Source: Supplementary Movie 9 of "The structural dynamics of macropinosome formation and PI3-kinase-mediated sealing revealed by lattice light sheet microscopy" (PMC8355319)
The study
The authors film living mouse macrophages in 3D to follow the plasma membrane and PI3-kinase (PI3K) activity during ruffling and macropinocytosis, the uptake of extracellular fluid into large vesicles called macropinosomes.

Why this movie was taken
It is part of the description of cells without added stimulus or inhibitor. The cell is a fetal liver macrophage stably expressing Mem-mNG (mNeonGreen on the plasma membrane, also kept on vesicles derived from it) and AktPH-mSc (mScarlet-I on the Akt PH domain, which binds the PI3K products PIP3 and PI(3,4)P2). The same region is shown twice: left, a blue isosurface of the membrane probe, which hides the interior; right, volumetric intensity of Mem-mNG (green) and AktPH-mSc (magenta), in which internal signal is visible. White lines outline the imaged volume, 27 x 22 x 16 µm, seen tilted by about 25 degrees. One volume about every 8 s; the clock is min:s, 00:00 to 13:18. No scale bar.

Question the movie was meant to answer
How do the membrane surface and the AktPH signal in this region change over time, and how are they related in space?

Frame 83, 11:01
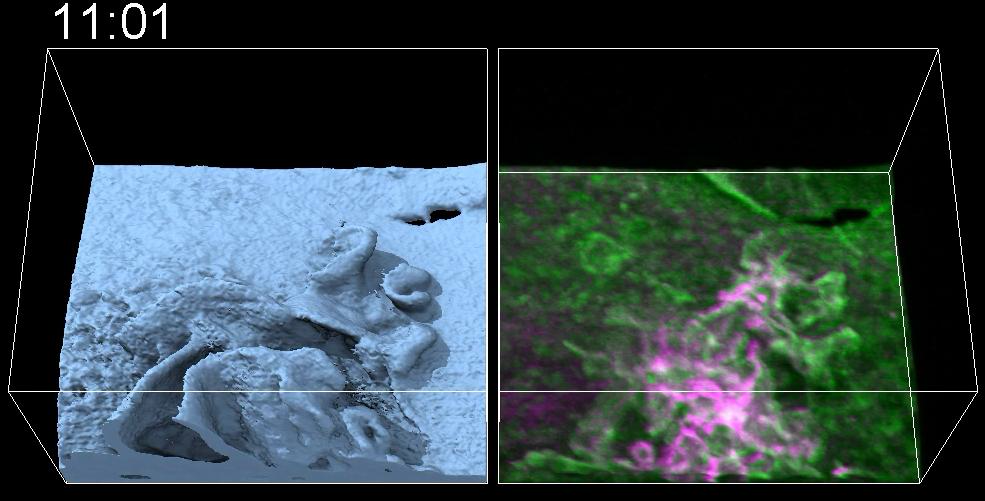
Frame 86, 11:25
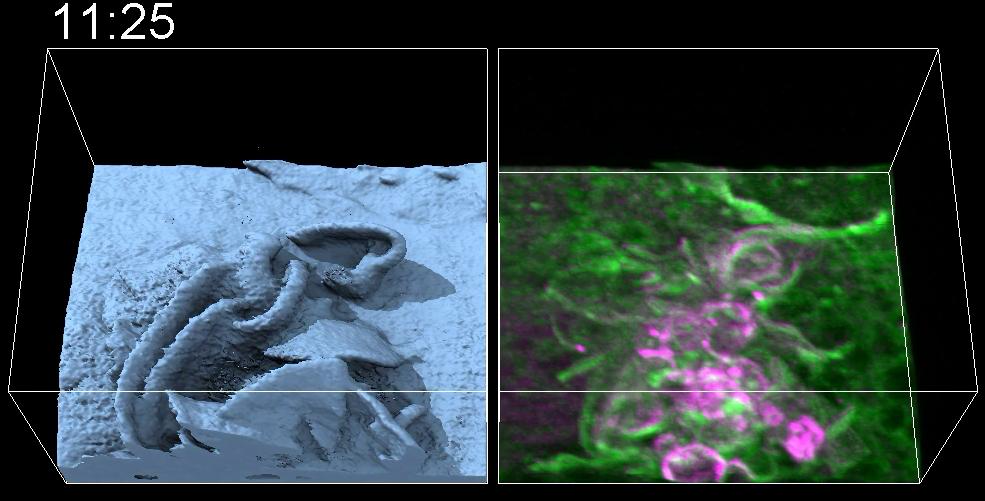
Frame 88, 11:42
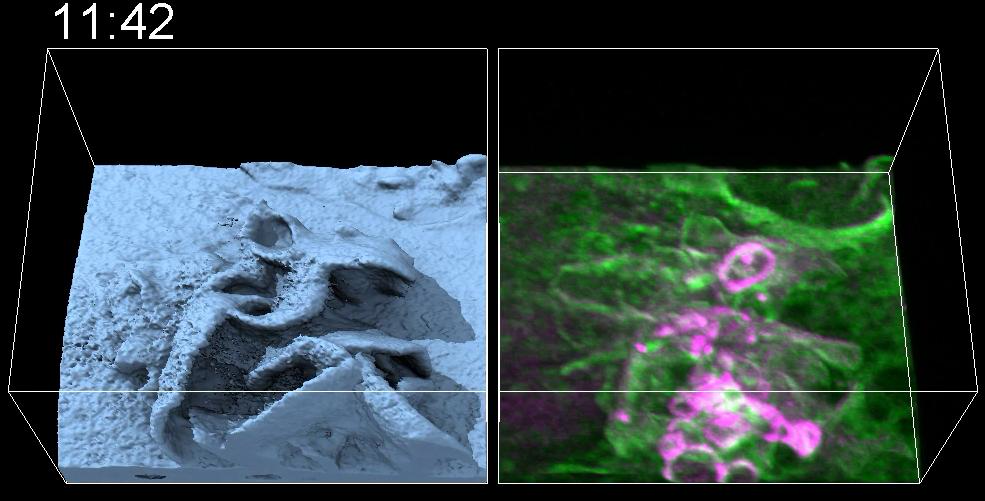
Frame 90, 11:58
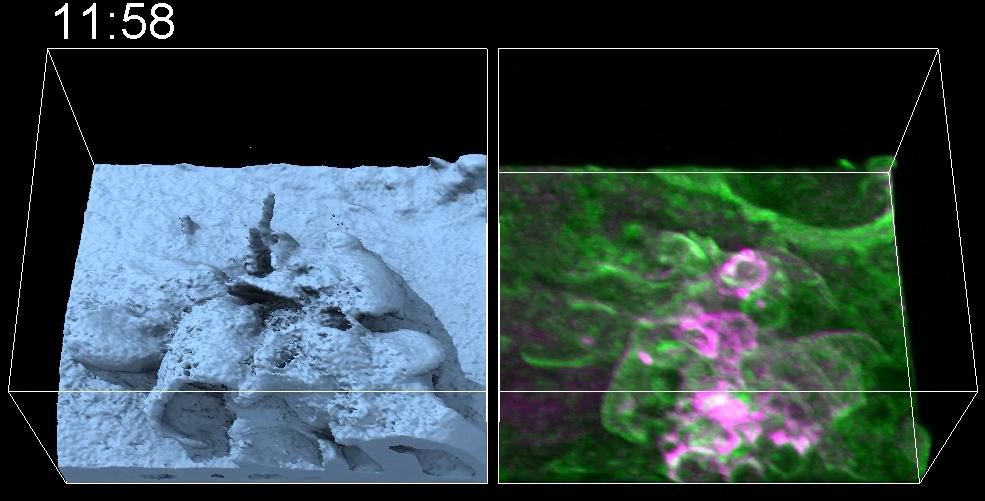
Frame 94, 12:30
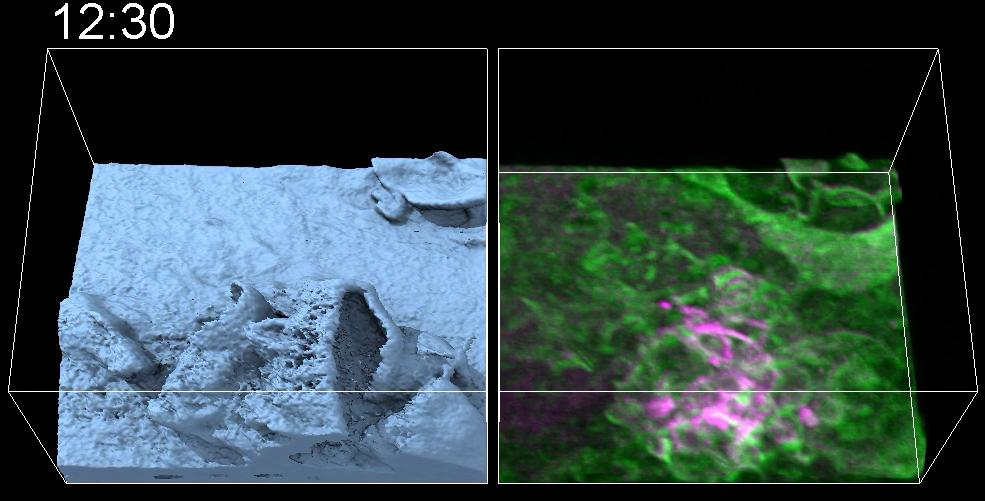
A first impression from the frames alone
The far-edge gap seems to be roofed over before it fills, leaving a Mem-mNG-bright arc around a dark space with no AktPH. Seen: the surface gap narrows to a slit by 11:01 and is closed by 11:17. In the intensity view a Mem-mNG-bright arc then remains, shaped roughly like the old gap margin. The area between the arc and the volume's back face still looks dark at 11:42 to 12:06, and Mem-mNG fills much of it by 12:30. No clear AktPH line appears. Inference: a thin lamella may have bridged the gap from above and briefly covered a large space, with cytoplasm following later. This would be large-scale membrane bridging without strong PI3K product. The notes treat it only as re-spreading of the margin. A neighbouring cell meeting this one, or a margin rising back into the volume, could also leave such an arc.

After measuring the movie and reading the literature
Bright arc is probably two overlapping cell edges
In the one event filmed, the gap at the edge of this macrophage closes because a thin membrane sheet, most likely from a neighbouring cell, spreads in and overlaps the first cell; the bright arc is probably that overlap, not the rim of a roofed empty space.

Limits first: this is one event in one cell, seen only in rendered movies. Z-sections, a second label and a fluid dye would settle who overlaps whom; none could be run.

The first reader saw a gap at the far edge close, leaving a Mem-mNG-bright arc around a dark area, and proposed that a lamella had roofed over an empty space. The closure and the arc are real. The emptiness is not supported.

A thin, textured sheet enters at the far right at frames 71-72 and spreads toward the viewer. It reaches the near cell's margin at frames 83-85 while that margin stays still. The 'dark' area afterwards is this sheet: 64-73 in 7 of 7 frames, against 58-63 while visibly advancing and mostly 1-12 in the true gap. What appears there by 12:30 is ruffles on the far sheet.

The arc's upper edge keeps the shape of the old margin while its lower edge moves about 60 pixels into the near cell's territory between frames 85 and 95, with a stall at frames 88-90. Red in the band (67) is close to the sum of the two sheets (62). Green (143) exceeds either sheet but falls short of the sum (168), and its rise over a quiet window is only about 23. Red gain also falls with starting brightness, and a nearby control area dimmed. Overlap of two sheets remains the best reading, not a proven one.

Whether the far sheet goes under is less certain. The moving edge leaves no dorsal step above control in 5 of 6 frames, but the fixed margin is a clear seam in only 3 of 6, where ruffles and shadows may contribute.

Ownership rests on one still: Fig. 5a at 08:20 shows another cell just beyond this edge, with fibres across the gap. A lobe of the same cell is not excluded. The bright domain at the start may be an earlier overlap, but the numbers there are weak.

AktPH is not wholly absent. A faint line flashes along the contact at frames 83-88, at first in step with membrane on the right and beside an AktPH-rich ruffle on the left. Contact-triggered PI3K activity is not shown.

Five other movies gave no clear repeat. The passages read do not discuss this contact. Lamella overlap between meeting macrophages is known in Drosophila, and gap closure by overlapping lamellipodia in endothelium. This is probably an ordinary cell contact.

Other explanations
1. Thin roof over an empty space that later fills: about 0.04. Against: in 7 of 7 frames the area is as bright as the advancing sheet, and later signal is ruffles above it. A fluid film beneath the sheet cannot be excluded.

2. A lobe of the same cell (or its margin re-spreading): about 0.15. For: both sheets carry the same probes, and nothing in the movie separates one cell from two. Against: the near margin stays at y about 220-224 while the other front approaches; Fig. 5a shows a separate cell there in one still.

3. Far sheet passing over the near cell: about 0.3. Against: no moving dorsal step found (5 of 6 frames at or below control). A thin step could be missed, and the seam is clear in only 3 of 6 frames.

4. Contact ridge plus local thickening or membrane accumulation, without overlap: about 0.1. For: a narrow bright ridge at frames 85-88, and green below the sum. Against: a sharp edge moves about 60 px behind a fixed margin, and red matches the sum.

5. Bleaching, drift or display artefact: about 0.02. The change is local, directional and in both channels.

(Rival 3 is a form of overlap, so these do not sum with the explanation's 0.85.)

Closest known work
Nearest: PMC4398973 (opened, passages). Colliding Drosophila macrophages (hemocytes) overlap their lamellae, couple their actin networks, then separate. Same: two macrophage lamellae meet and overlap. Differs: in vivo, actin imaging; no PI3K reporter in the passages read.

PMC7815704 (opened, passages): endothelial junction-associated intermittent lamellipodia overlap adjacent cells and close intercellular gaps. Differs: VE-cadherin junctions, endothelium.

PMC8784505 (abstract only): cryptic lamellipodia in epithelial cells.

PMC8355319 (source, passages): Fig. 5a pictures the neighbour.

Left as new: only one probable example in cultured mouse macrophages, seen with an AktPH reporter.

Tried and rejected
Empty dark space, tested against the true gap's brightness: rejected. Moving dorsal step, for the far sheet on top: not found, with limited sensitivity. AktPH enrichment at first contact by R/G: clearly raised only beside an existing ruffle; the right arc rises later, in frames 91-94. Early bright domain as an earlier overlap: the step finder gave only a modest drop (G 161 to 128, R 72 to 61), and the green level after withdrawal (110-136) was not far below 151, so this rests mainly on the images. A front regression that pooled later ruffle steps (post-contact r 0.37-0.65 in five of six columns) was discarded in favour of the per-frame edge.

